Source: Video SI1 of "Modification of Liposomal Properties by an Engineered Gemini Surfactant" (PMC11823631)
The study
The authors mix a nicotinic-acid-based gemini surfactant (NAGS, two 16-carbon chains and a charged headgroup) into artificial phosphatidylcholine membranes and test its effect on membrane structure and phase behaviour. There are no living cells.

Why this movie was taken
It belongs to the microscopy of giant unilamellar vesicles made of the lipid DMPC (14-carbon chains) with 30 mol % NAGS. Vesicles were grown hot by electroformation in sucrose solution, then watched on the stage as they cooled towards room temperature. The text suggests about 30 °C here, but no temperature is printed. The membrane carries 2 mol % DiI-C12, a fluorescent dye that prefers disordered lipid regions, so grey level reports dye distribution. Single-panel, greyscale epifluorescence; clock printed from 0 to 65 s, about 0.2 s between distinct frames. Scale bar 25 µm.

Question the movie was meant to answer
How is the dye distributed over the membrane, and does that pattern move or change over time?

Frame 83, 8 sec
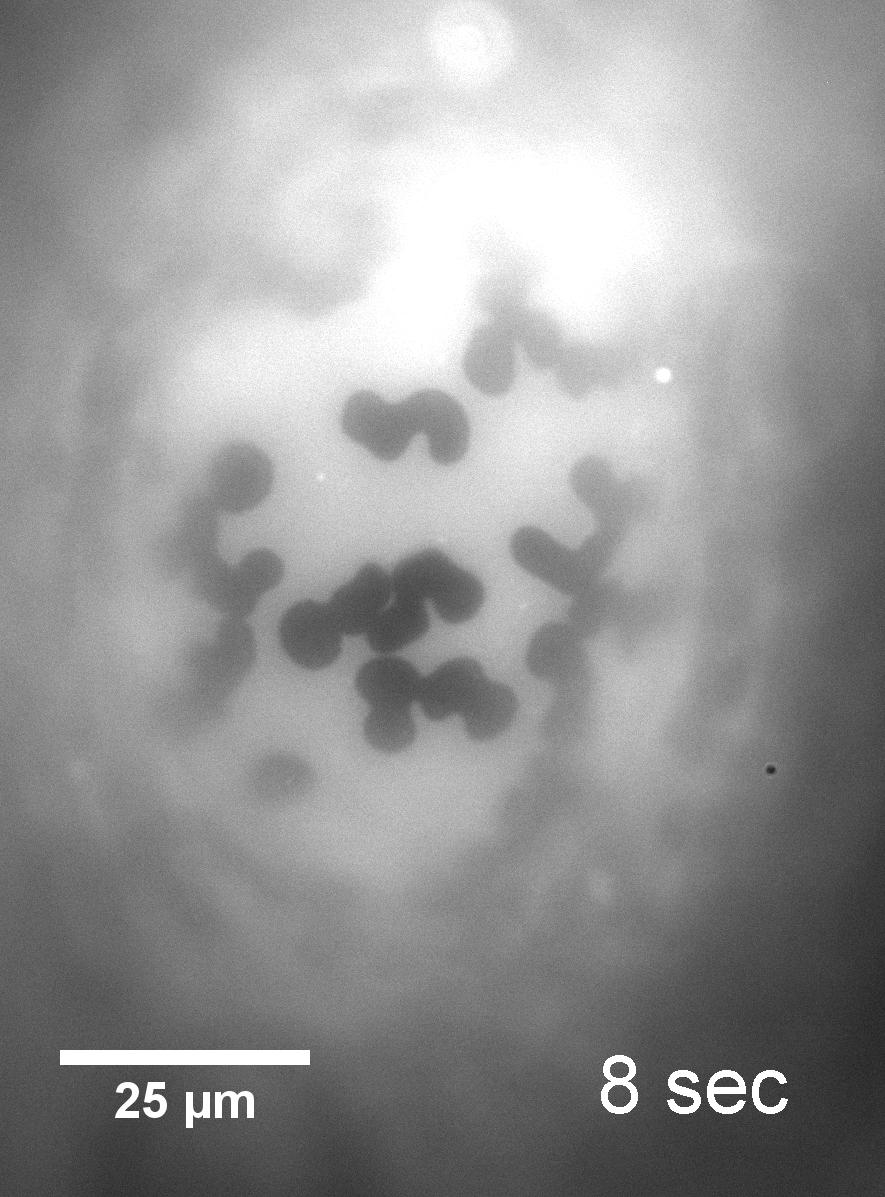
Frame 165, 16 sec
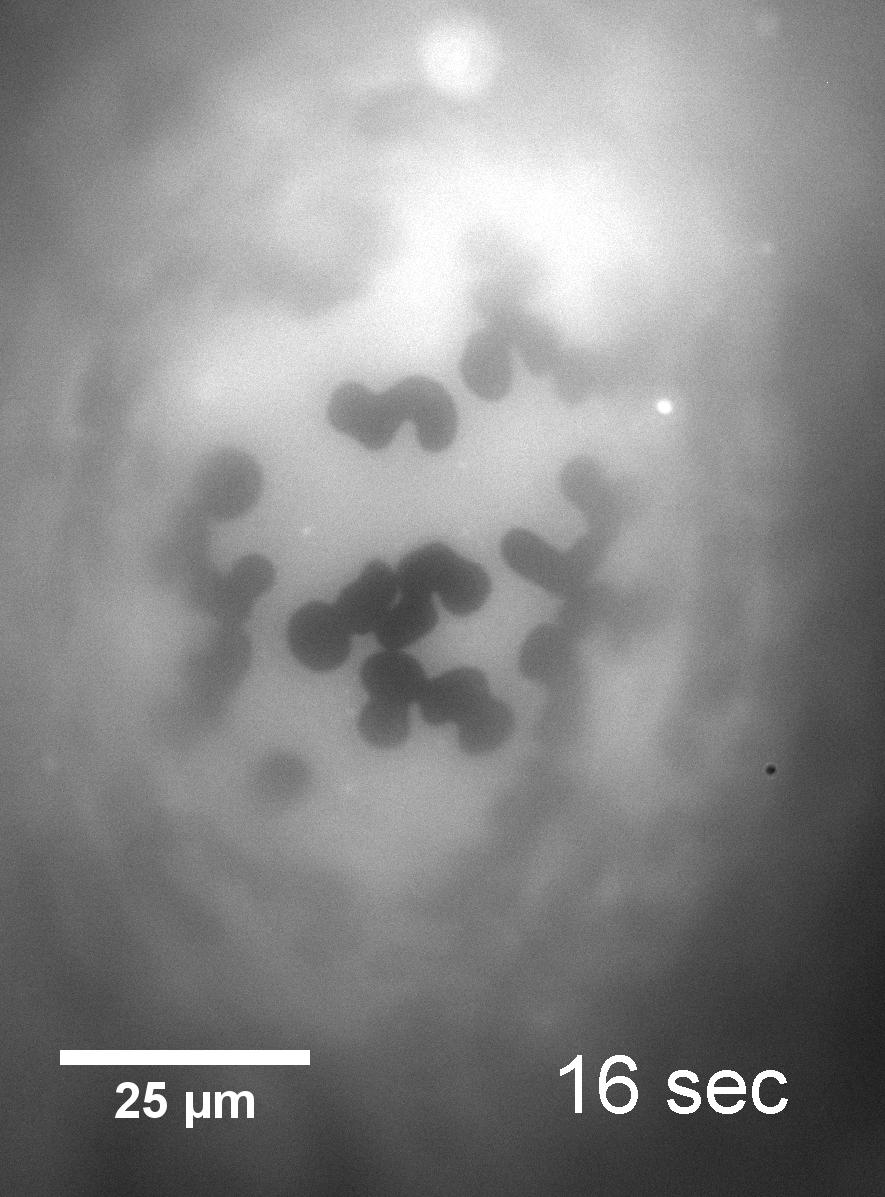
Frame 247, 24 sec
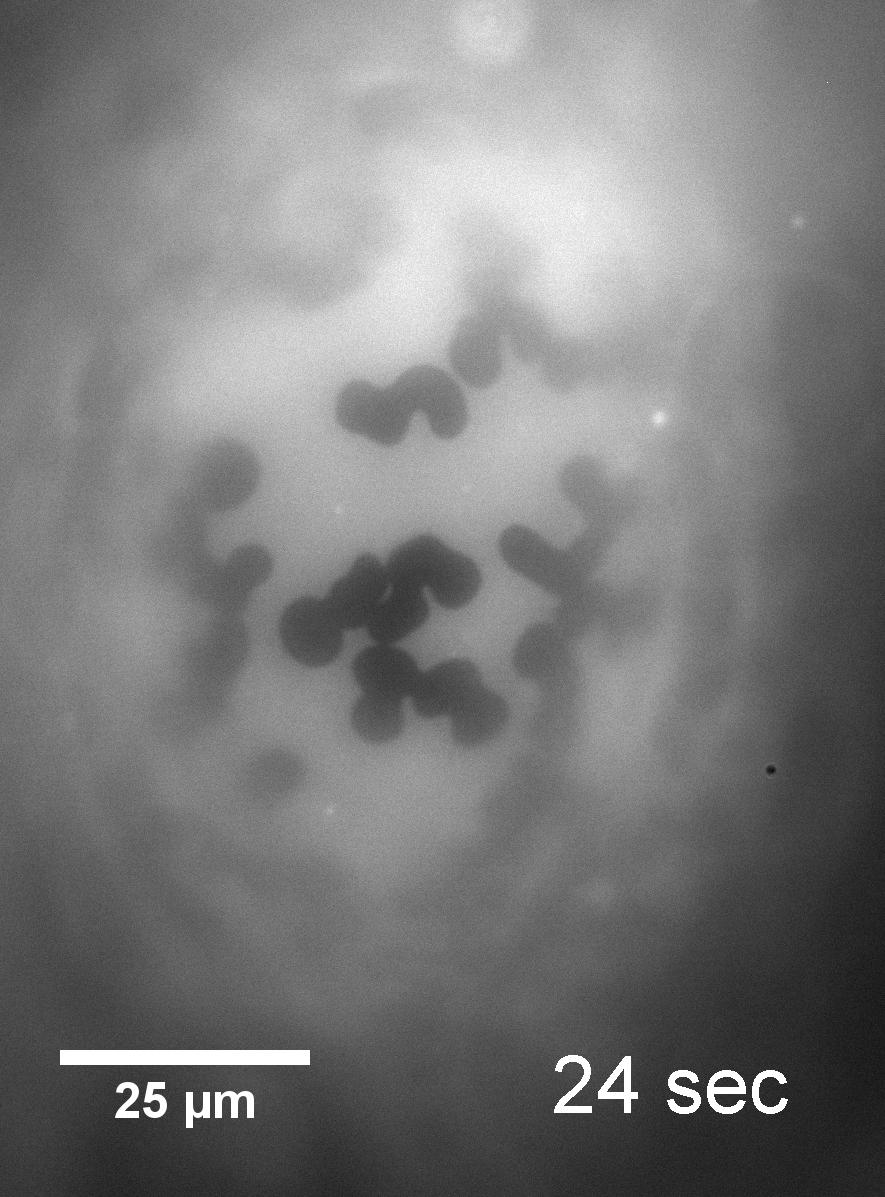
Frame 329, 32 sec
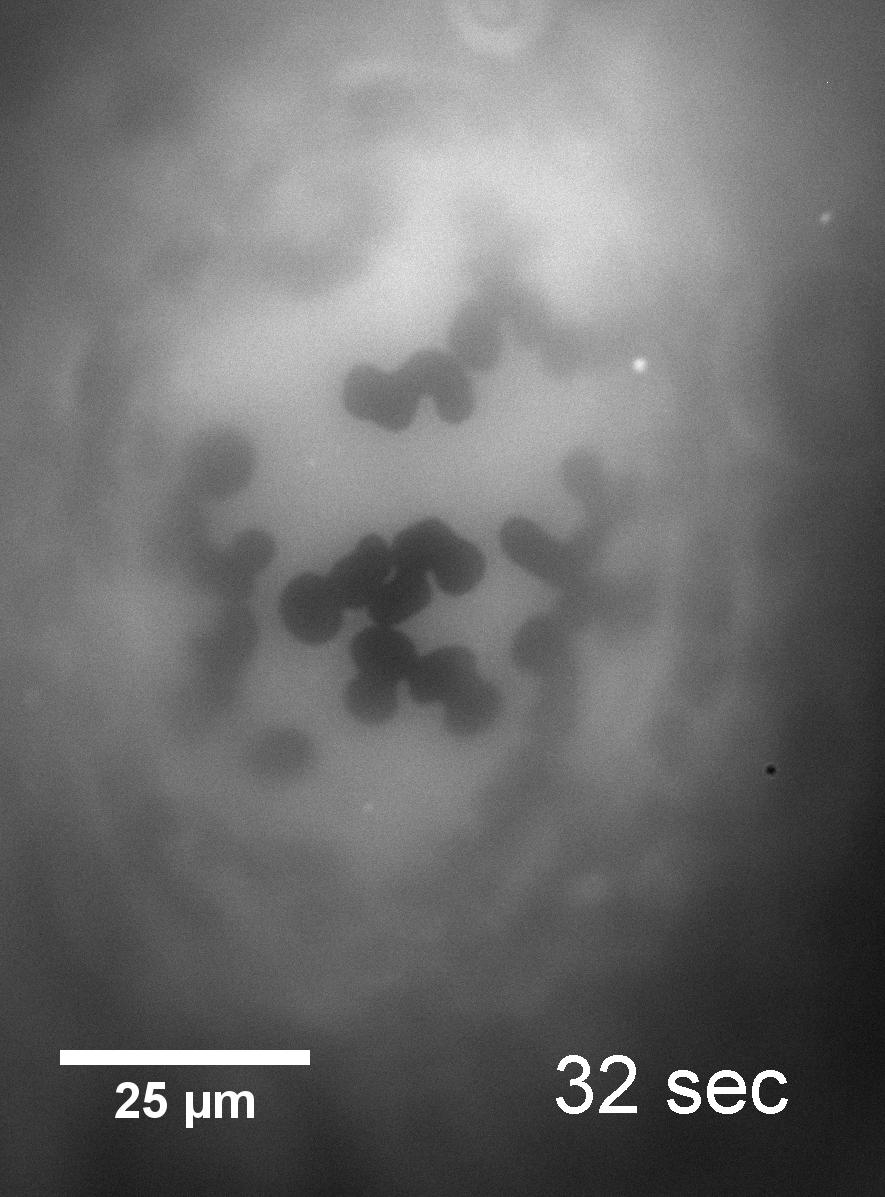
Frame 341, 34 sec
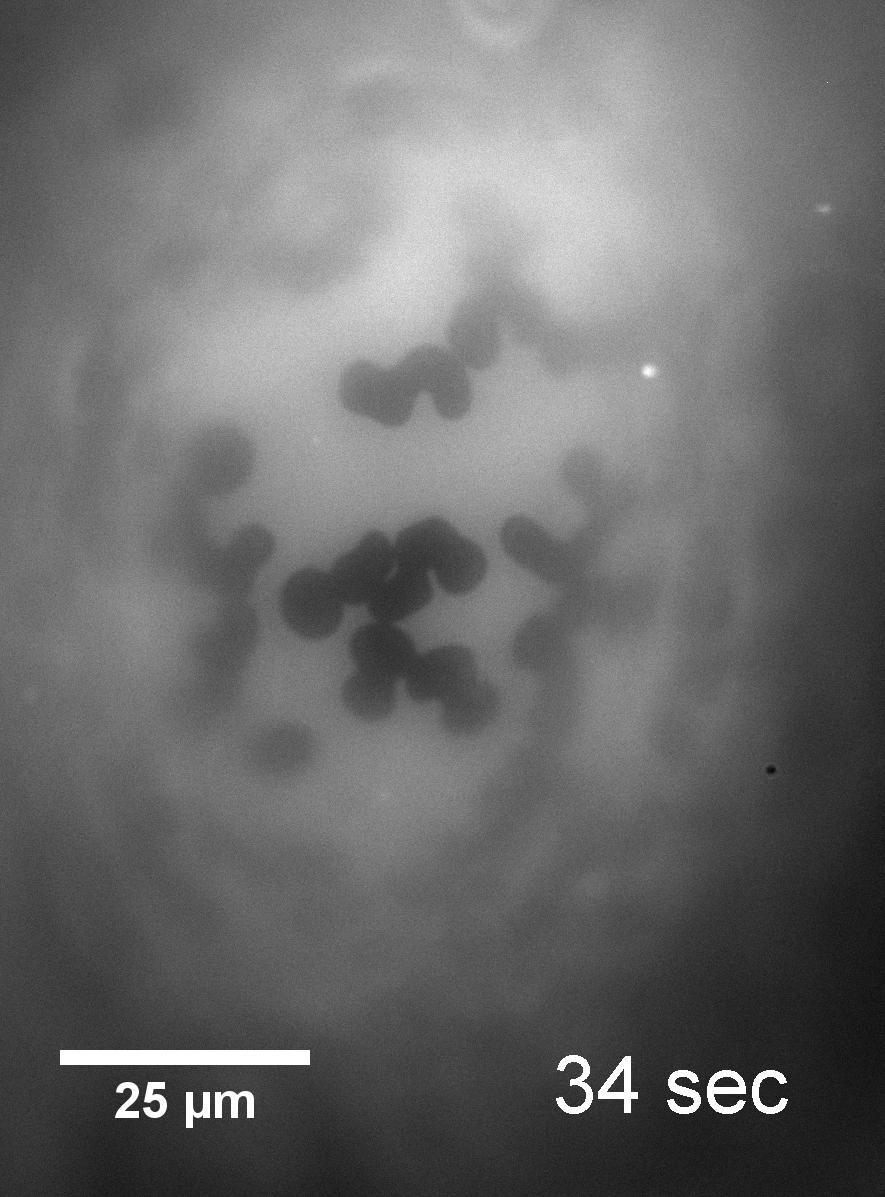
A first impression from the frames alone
The contact seems to change from a free pivot to a locked joint, and thermal motion alone could have driven the early swing. Seen: the dye-rich strip closes at about 10-11 s while the lower cluster swings by about 12° over a few seconds. For the remaining ~50 s the angle between the clusters changes by only a few degrees, even while the pair turns as one body. Established: for a disc about 5 µm in radius in a membrane whose drag is set mainly by water, the standard large-disc result gives rotational diffusion near 0.003 rad²/s. That is roughly 10° in 5 s and about 30° in 50 s. Inference: the swing needs no special force, but the later stillness is less than expected of a free hinge. It suggests that the bond stiffened within seconds, perhaps by lipid packing across the contact. The lobes inside the older clusters show no visible flexing, as expected if their junctions matured earlier.

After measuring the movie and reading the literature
Two touching membrane islands swing, then lock rigidly
In the one new contact seen, a cluster of stiff membrane islands swung about 15 degrees as it touched another, and within roughly five seconds the two were turning together as one rigid body with almost no bending at the joint.

This rests on one contact in one vesicle. No other movie shows a contact forming, so neither repetition nor ageing of the bond could be tested.

In this DMPC-NAGS vesicle, dark domains that exclude the dye form branched clusters in a bright, fluid membrane. Two central clusters meet. I tracked the rotation of both, and of three unbonded bodies, through the kept frames. Rotations injected as a test were recovered.

The observation holds. The bright strip between the clusters fades to its floor at about 10.5 s and is from then on as dark as the junctions already present at the start. The angle between the clusters goes from -14.9° at 8 s to -0.9° at 14 s and then stays. Nearly all of the swing is made by the lower cluster. From 16 to 48 s the hinge wanders by 2.5° while both clusters turn 11-12° together. At a 10 s lag its mean-square change is 1.4 deg², against 9-45 deg² in 9 of 9 pairs that do not touch. So bending at the joint stopped while rotation did not. Lobes away from the contact, and a fit that allows for foreshortening, agree. Over only 16 s an unbonded pair can be almost as quiet, so the longer record matters.

The interpretation is half right. The joint is rigid; that much is seen. A thermal swing on a free pivot is less likely than a directed one, but is not excluded. The clusters' own earlier motion predicts 3-4° over the swing, against roughly 15°. The swing decelerates with a time constant of about 2.5 s, and the fastest jitter had dropped while it continued. Against this, fluctuations at 1 s fell only modestly at contact, and one small free domain turned 13.7° relative to the upper cluster in an equal time. The reader's thermal estimate took a 5 µm disc; the clusters move far less.

The cause is untested: edge attraction rolling the cluster to rest, and solid packing across a short contact, are inferences. A bond stiff from first touch would look the same as one that stiffened within seconds.

The paper says that these domains aggregate instead of coalescing and are therefore gel-like; Figure 3E-F appears to show before and after. It measures no rotation. The nearest other paper opened describes solid plates held near each other without touching. What is left as new is a measured swing and lock for one contact, a modest extension of expected gel behaviour. Many contacts, tracked from before touch at fixed temperature and focus, would decide the rest.

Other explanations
1. Thermal swing on a free pivot, then ageing (the first reader's version). For: one unbonded pair changed by 13.7° in 5.6 s, four others by up to 9.7°. Against: the two clusters' own measured mobility predicts 3-4°, and jitter was low while the swing continued. About 0.25.
2. Joint damped and stiff from first contact, creeping to rest with no ageing step. For: jitter falls at about 10 s, the motion is exponential, the neck stops widening by 12 s. Against: the 1 s-lag fluctuation falls only modestly at contact. Not separable from ageing with one event. About 0.45.
3. Steric stop or hydrodynamic slowing without bonding. Against: a one-sided stop would allow swinging back, and none occurred while the pair turned about 12°; wedges stay open on both sides. About 0.06.
4. Artefact of tracking, template overlap, tilt or focus. For: the scene drifts, dims and refocuses near 57 s. Against: injection test, lobes away from the contact, foreshortening fit, and unbonded pairs measured the same way. About 0.02.
5. Long-range flow or elastic force driving the swing. For: the hinge already drifted from -19° to -15° before contact, and about half of the swing came before the gap was fully closed. Against: the left and right chains show no matching turn. About 0.2 as a contributor.

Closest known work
Nearest: PMC11823631 (source, opened): the same event class described in words as aggregation of gel-like domains. Left as new: the measured swing, the rigid turning of the joined pair, and the comparison with unbonded pairs, for one contact.
PMC11358708 (opened by keyword passages): Brownian solid plates in fluid giant-vesicle membranes, with attraction and a repulsive core that keeps them from touching. Same kind of system; here the gap closes and the pair locks.
PMC11043355 (opened by keyword passages): flower-shaped solid domains thought to grow by edge addition, not aggregation; the passages seen do not follow contacts.
PMC12636018 (not opened, search abstract only): particle-filled drops that merge partially; an analogue, not membranes.
Ten searches found no measured hinge angle between two membrane domains. The search covers only open PubMed Central titles and abstracts.

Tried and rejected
- Theoretical disc mobility as yardstick: it scales as 1/radius³ and gives 26 deg² in 1 s at 5 µm but 4.4 at 9 µm; the clusters are irregular and crowded. Each cluster turned about 1.1-1.3 deg² in 1 s after contact. Measured motion was used instead.
- "The swing exceeds every free change": withdrawn. It held for the neighbours of a check (maximum 9.7°) but the small upper domain reached 13.7°.
- A second contact (upper cluster with the right chain, 58-65 s) as a repeat: relative rotation there is lower, but a narrow gap remains, the window is 6 s and focus changes; not counted.
- Upper-domain track after about 57 s: fails, not used.
- Internal flexing at 48-57 s: coincides with defocus, not interpreted.
- Neck growth as ageing: flat after 12 s and limited by blur.
- Sub-parts of the side chains against their whole: masks overlap, so not an independent rigidity control.
- A check probably ran out of time before saving and a check failed on the missing file; redone at checks.

